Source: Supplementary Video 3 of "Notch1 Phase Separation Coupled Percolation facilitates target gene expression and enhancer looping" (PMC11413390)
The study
The authors use a light-controlled Notch1 construct (OptoNotch) in cultured human cells. Blue light triggers a split TEV protease that cuts the Notch1 intracellular domain (N1ICD) from the plasma membrane so that it can enter the nucleus. They examine how N1ICD is organised there and how this relates to transcription of target genes.

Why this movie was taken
It is part of the basic physical description of the bright N1ICD foci in the nucleus. N1ICD carries a green fluorescent tag (mEmerald), shown here in greyscale; brighter means more N1ICD. The cells are live, OptoNotch-activated HEK293 (cell line taken from the text, not the movie legend). Single panel, a close-up of a small region, spinning-disc microscope; whether super-resolution (SRRF) processing was applied to this movie is not stated. The printed clock, read as h:min:s plus a last field, runs from 0 to 4 min 32 s over 273 frames, about 1 s per frame. Scale bar 1 µm.

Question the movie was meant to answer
How do individual nuclear N1ICD foci behave over a few minutes, in position, shape, size and brightness, and what does that suggest about their physical nature?

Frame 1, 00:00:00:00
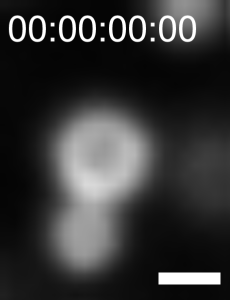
N1ICD is the transcription-activating part of the Notch1 receptor. Normally ligand binding leads γ-secretase to cut it free; here, blue light makes a split TEV protease do this job, so the timing of release is under the experimenter's control. In the nucleus, N1ICD is known to join the DNA-binding protein RBPJ and Mastermind, which recruit acetyltransferases such as p300 to switch on target genes.

In these activated cells, N1ICD-mEmerald is already concentrated into discrete bodies, with little signal in the nucleoplasm between them. The largest is nearly round and about 1.5 µm across, and a smaller body, about 1 µm wide, abuts it. A third lies at the edge of the view, and a faint haze beside the pair is probably N1ICD out of focus.

The large body has a dimmer centre and a brighter rim, strongest near the contact with its neighbour. N1ICD may be enriched in a shell around material that partly excludes it, though super-resolution processing, if used, could exaggerate a ring.

Roundness fits a liquid-like condensate shaped by surface tension, but a solid aggregate could also look round. The pair might be merging, separating or merely overlapping; the coming minutes test whether they flow, fuse, exchange material or stay fixed.

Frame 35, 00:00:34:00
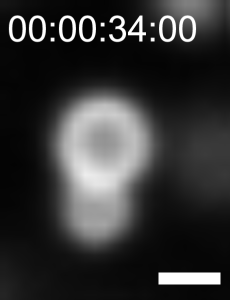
The two N1ICD bodies are drawing together and their contact is broadening, as expected if they have begun to merge. The smaller body swings into line beneath the larger one, their centres close from about 1.4 to 1.2 µm, and the neck widens from about 0.8 to 1.1 µm, until it is about as wide as the smaller body. The haze beside them shifts the same way as the large body, so some of the motion is shared nuclear or stage movement, but the narrowing gap is not.

The contact was already about a quarter brighter than the rest of the large body's rim, and it roughly keeps that lead. The brightening over the first 14 s is shared by the whole rim, whose outer edge also sharpens, so it is better explained by improving focus than by N1ICD pooling in the neck. The lasting excess could be real enrichment or two overlapping bodies adding their signals. The smaller body remains distinct and dimmer, so mixing is incomplete. If this is liquid fusion, it is slow, probably because the material is viscous or tethered to chromatin.

The larger body keeps its dim centre as it moves, making the shell more likely a persistent feature.

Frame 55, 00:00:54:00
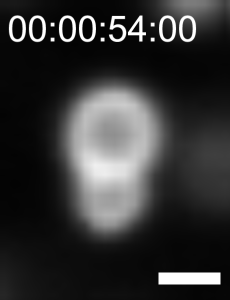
The N1ICD bodies now behave as one joined unit, but they have not yet blended into one sphere. The pair jitters and drifts together by roughly 0.2 µm, about twice as far as the neighbour at the edge of the view, so real attachment is more likely than chance overlap in depth. The merger continues slowly: their centres close by about another 0.1 µm, to 1.1 µm, and the neck widens to nearly 1.2 µm. It is now at least as wide as the smaller body, with only a shallow notch remaining, although the pair's overall length hardly changes.

By 51–54 s the smaller body shows a faint dim centre of its own, and the N1ICD-rich junction has evened out into a band across the neck, separating the two centres. This suggests two N1ICD-rich shells pressed together or sharing a wall, rather than a simple liquid neck. Purified low-viscosity droplets of micrometre size fuse within seconds or less in vitro [PMC8514506], so viscous or gel-like material, or tethering to chromatin, probably slows coalescence here. A slight focus change could also help reveal the smaller body's centre.

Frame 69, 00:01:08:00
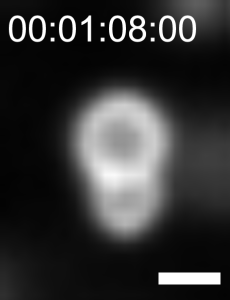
The joined N1ICD bodies keep merging slowly under an outline that is still two-lobed. Their centres close from about 1.1 to 1.0 µm, mostly within the first few seconds, and the ratio of length to width falls from about 1.6 to 1.5, mainly because the pair becomes broader. Its length stays near 2.4 µm. The change is small, but it continues the trend of the first minute, so coalescence is slow rather than stalled.

The pair first tilts by several degrees and shifts along its own axis, then drifts sideways by about 0.2 µm, with the smaller body following the larger. This supports physical attachment. The neighbour at the edge of the view shifts slightly, so nuclear or stage drift may contribute.

The smaller body's dim centre persists and stands out a little more from its rim, so it is less likely to have been a passing focus effect. The N1ICD-rich band still separates the two centres at undiminished brightness. A shared wall between shells therefore remains plausible, and the slow relaxation suggests viscous, gel-like or tethered material, without telling these apart.

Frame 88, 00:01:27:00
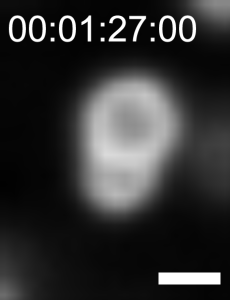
The joined N1ICD bodies go on coalescing while they pivot as one unit. Their centres close from about 1.0 to 0.85–0.9 µm, mostly between 1:12 and 1:22, and the pair shortens from about 2.4 to 2.3 µm while the neck broadens. Its axis stays nearly unchanged until about 1:18, then tilts by roughly 10–15° by 1:27 as the smaller body swings to one side beneath the larger. Tilt in depth could mimic some of this shortening. The pair also travels about 0.3 µm, but the surrounding bodies and haze move broadly the same way, so much of that is probably nuclear or stage drift. The pivot is harder to explain by drift, and may reflect local chromatin motion turning a loosely held pair.

One flank of the neck is now almost straight while the other still tapers inward. The N1ICD-rich junction loses its bright spot and fades by about a tenth, somewhat more than the rims, while the smaller body's dim centre brightens slightly. N1ICD may be starting to redistribute, although the whole pair dims a little, so focus contributes. Both dim centres persist, so the interiors have not merged. Deformable but slowly relaxing material fits better than a rigid aggregate, without excluding one.

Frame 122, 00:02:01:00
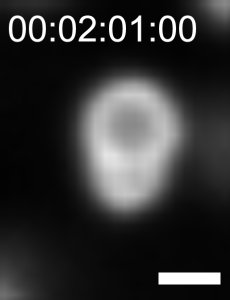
The two N1ICD bodies continue to reshape into one: the pair loses its two-lobed outline and becomes a smooth, tapering pear. The concave flank of the neck fills in gradually, mostly by 1:50, while overall length eases only from about 2.3 to 2.2–2.3 µm. The axis swings back through much of the earlier tilt, so that pivot was reversible wobble, and some of the smoother outline may come from viewing angle.

Inside, the boundary between the two bodies is weakening. A bright N1ICD spot at one side of the junction returns by 1:33, but the middle of the shared wall fades by about a tenth between then and 2:01. Over the same time the smaller body's dim centre brightens, still clear at 1:38, weaker by 1:50 and barely detectable at 2:01, whereas the larger body's centre becomes slightly darker. These opposite changes are not what a uniform change in brightness would give. N1ICD may be moving from the wall into the smaller interior, although blur from the closing rim, or a tilt, could also hide so small a feature.

Smoothing over tens of seconds favours slow, viscous or viscoelastic coalescence over a rigid aggregate, but the pair is still far from a sphere.

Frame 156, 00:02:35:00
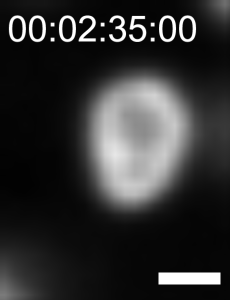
The two N1ICD bodies now appear to be joining their interiors, the clearest sign yet of true coalescence. The shared N1ICD-rich wall, already thinning, still separates them at 2:12–2:18. By 2:24 it is only slightly brighter than the smaller body's dim centre, and by 2:29 it is no longer distinguishable from it, leaving a dimmer channel between the two centres. The channel persists at 2:35, though still brighter than the large interior. The opening is therefore the end of a gradual fade rather than a sudden rupture. The smaller interior becomes easier to see again, but its signal falls only slightly, so it keeps more N1ICD than it had at first, or receives more blur from the shrinking lobe.

N1ICD probably retracts from the shared wall into the common rim, leaving one shell around a joined, N1ICD-poorer core. The spot that stays bright on one flank of the neck could be a remnant of that wall. A change in tilt might mimic the opening.

One flank indents again around 2:12–2:18, then smooths into a plumper egg shape, with length easing to about 2.2 µm. Such slow relaxation supports deformable, viscous or viscoelastic material over a rigid aggregate.

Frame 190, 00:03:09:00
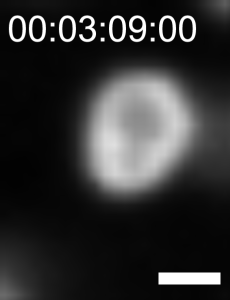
The fused N1ICD body keeps rounding up slowly, and its joined interior persists. Its length eases from about 2.2 to 2.1 µm while its width grows slightly, from about 1.7 to 1.8 µm, as expected if surface tension is pulling the smaller lobe into the larger. The outline still tilts and flexes, most noticeably around 2:46–2:52, so only the net change is informative.

The N1ICD-poor channel between the former interiors stays open for the full 34 s, although its depth and width fluctuate. By 3:03–3:09 it forms a keyhole with the larger core. Its survival through changes in tilt makes true opening of the wall more likely than a viewing-angle effect. N1ICD remains enriched on both sides of the neck, probably where the broken wall meets the rim. The brighter side is weaker and more spread along the rim by 3:09, perhaps through redistribution, but this spot has faded and returned before.

The persistent rim and core suggest two phases relaxing together, slowed by viscosity, elasticity or chromatin tethering.

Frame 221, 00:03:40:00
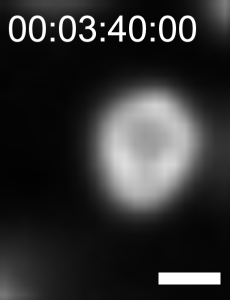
The fused N1ICD body appears smaller in this plane, but it makes no net progress toward a sphere. Its length falls from about 2.1 to 2.0 µm and its width from about 1.8 to 1.7 µm, so its visible area drops by about 8% while its proportions hardly change. The N1ICD-poor core becomes about 7% brighter by 3:25 and stays so, while the body's total signal falls by a similar amount as its area. The haze beside it dims too, so a shift in focus or a turn of the body in depth is the likeliest cause; real compaction cannot be excluded.

The flank that was flat until about 3:24 bulges outward by 3:40 as the long axis swings more upright, and some of this may also be a change in viewing angle. The roughly 0.3 µm displacement, mostly in two steps around 3:24 and 3:40, is partly shared by bodies at the edge of the view.

The two former interiors stay connected. A faint bridge partly separates the smaller pocket at 3:14–3:19, the channel reopens by 3:24, and by 3:40 it is only a weak notch below a rounder core. The brighter neck spot recovers by 3:14, so its weakening at 3:09 was fluctuation.

The levelling of shape suggests deformable material restrained by viscosity, elasticity or tethering.

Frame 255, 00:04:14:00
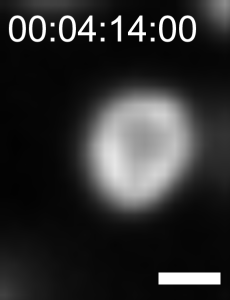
The fused N1ICD body rounds up only marginally, but its interior looks more like a single space. The core that was round at 3:40 tapers toward the former smaller lobe by 3:46 and remains a teardrop-shaped pocket through 4:14, without the bridge that partly divided it earlier. The signal in the core and in the pocket hardly changes meanwhile, so this is a change of shape or viewing angle, not a visible gain or loss of N1ICD inside.

N1ICD at the old neck now lies more along the rim than across the interior. It forms an elongated band on one flank, brighter than the opposite side throughout, and both flanks vary only by several per cent without a clear trend. Remnants of the shared wall are probably being absorbed into the shell, although enrichment remains uneven.

Length stays near 2.0 µm and width near 1.7 µm. One shoulder squares off and the flank below it straightens, so the outline still deforms without settling into a sphere. Viscosity, elasticity or chromatin contacts could all cause this slow relaxation.

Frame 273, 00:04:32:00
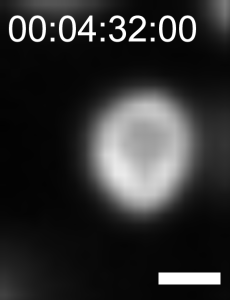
The fused N1ICD body evens out its outline without getting measurably closer to a sphere. Its squared shoulder persists to about 4:23, then rounds off by 4:26, while the former smaller lobe swings back beneath the larger one and leaves a nearly symmetrical egg. Length remains about 2.0 to 2.1 µm and width about 1.7 µm, so this is local smoothing, perhaps with some tilt, and the squared shoulder was a passing deformation.

The N1ICD-poor core stays a single teardrop pointing into the old lobe, supporting lasting union of the two interiors. N1ICD still lines both sides of that point, more strongly on one flank, so traces of the old neck have probably not fully spread through the shell.

Over the whole movie, two bodies joined, opened a shared wall and partly rounded, which favours a deformable, liquid-like condensate over a rigid aggregate. Its incomplete relaxation after minutes implies high viscosity, elasticity or chromatin tethering; photobleaching recovery could test molecular mobility. This movie does not show whether the bodies are transcriptionally active.

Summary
Blue light cuts N1ICD from the membrane, and N1ICD that reaches the nucleus is known to join RBPJ and Mastermind to switch on target genes. Here N1ICD-mEmerald was already concentrated in discrete bodies, and the movie follows two of them merging. At 0:00 a body about 1.5 µm wide, with an N1ICD-rich rim and poorer core, abutted one about 1 µm wide. By about 0:40 their neck had widened from 0.8 to 1.1 µm, as wide as the smaller body. By 1:08 they moved as a unit, with a bright shared wall between two dim interiors. That wall then faded gradually while the outline smoothed, and by 2:24–2:29 the interiors appeared joined. Rounding continued until about 3:10 and then levelled off. By 4:32 the body was an egg about 2.0 by 1.7 µm with one teardrop-shaped core. Surface tension probably drove the merger, against viscosity, elasticity or chromatin tethering.

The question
Partly answered. The foci drift and pivot by tenths of a micrometre, partly with their surroundings, and can fuse. The pair shortens from about 2.6 µm (0:00) to 2.0 µm (4:32), and its ratio of length to width falls from about 1.9 to 1.2 with a time constant near 2 min. Its neck widens mainly before 0:40, its outline is smooth by 2:01, and its interiors join (2:24–2:29, still joined at 4:32). Local brightness fluctuates. Total signal shows no steady loss, but visible area and signal drop by about 8% around 3:15–3:40, probably from focus or tilt. This favours deformable, liquid-like condensates over rigid aggregates. However, rounding is incomplete, so viscous liquid and soft gel remain possible. Only one fusion is seen, in one plane. Molecular exchange is not measured here, but in the paper's Supplementary Video 2 bleached bodies regain about half their signal in some 4 min, so N1ICD there is partly and slowly exchanged. Fusing N1ICD bodies were also seen in 293T cells [PMC13674738].

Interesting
1. N1ICD forms a shell around a poorer core. The core may hold another phase, perhaps RNA or partner proteins. A growing body in the paper's Supplementary Video 6 is also ring-shaped, and other light-induced nuclear condensates are hollow, with RNA limiting their fusion [PMC11465050]. I am fairly confident of the dim core, less of its cause, since image processing could exaggerate it. Unprocessed 3D imaging with co-labelled RBPJ, Mastermind, p300 and RNA would test this.

2. The shared N1ICD-rich wall keeps its brightness for about a minute, then fades over roughly 80 s until the interiors join, and traces remain along the rim. Shell material may be a barrier to fusion, more viscous than the core. My confidence is moderate, because tilt could mimic opening. Fast z-stacks of many fusions, with photobleaching of shell and core separately, would test it.

3. Relaxation is steady overall but slow, and it stops short of a sphere while the outline still indents, squares off and recovers. Purified droplets of micrometre size fuse in seconds or less [PMC8514506], and simulations suggest that chromatin slows coalescence of nucleoli [PMC8613291]. Chromatin tethering or active motion might hold and deform the body while surface tension rounds it. This is speculative. Tracking labelled chromatin, depleting ATP, or comparing DNA-binding-deficient RBPJ could test it, as could measuring fusion time against size.

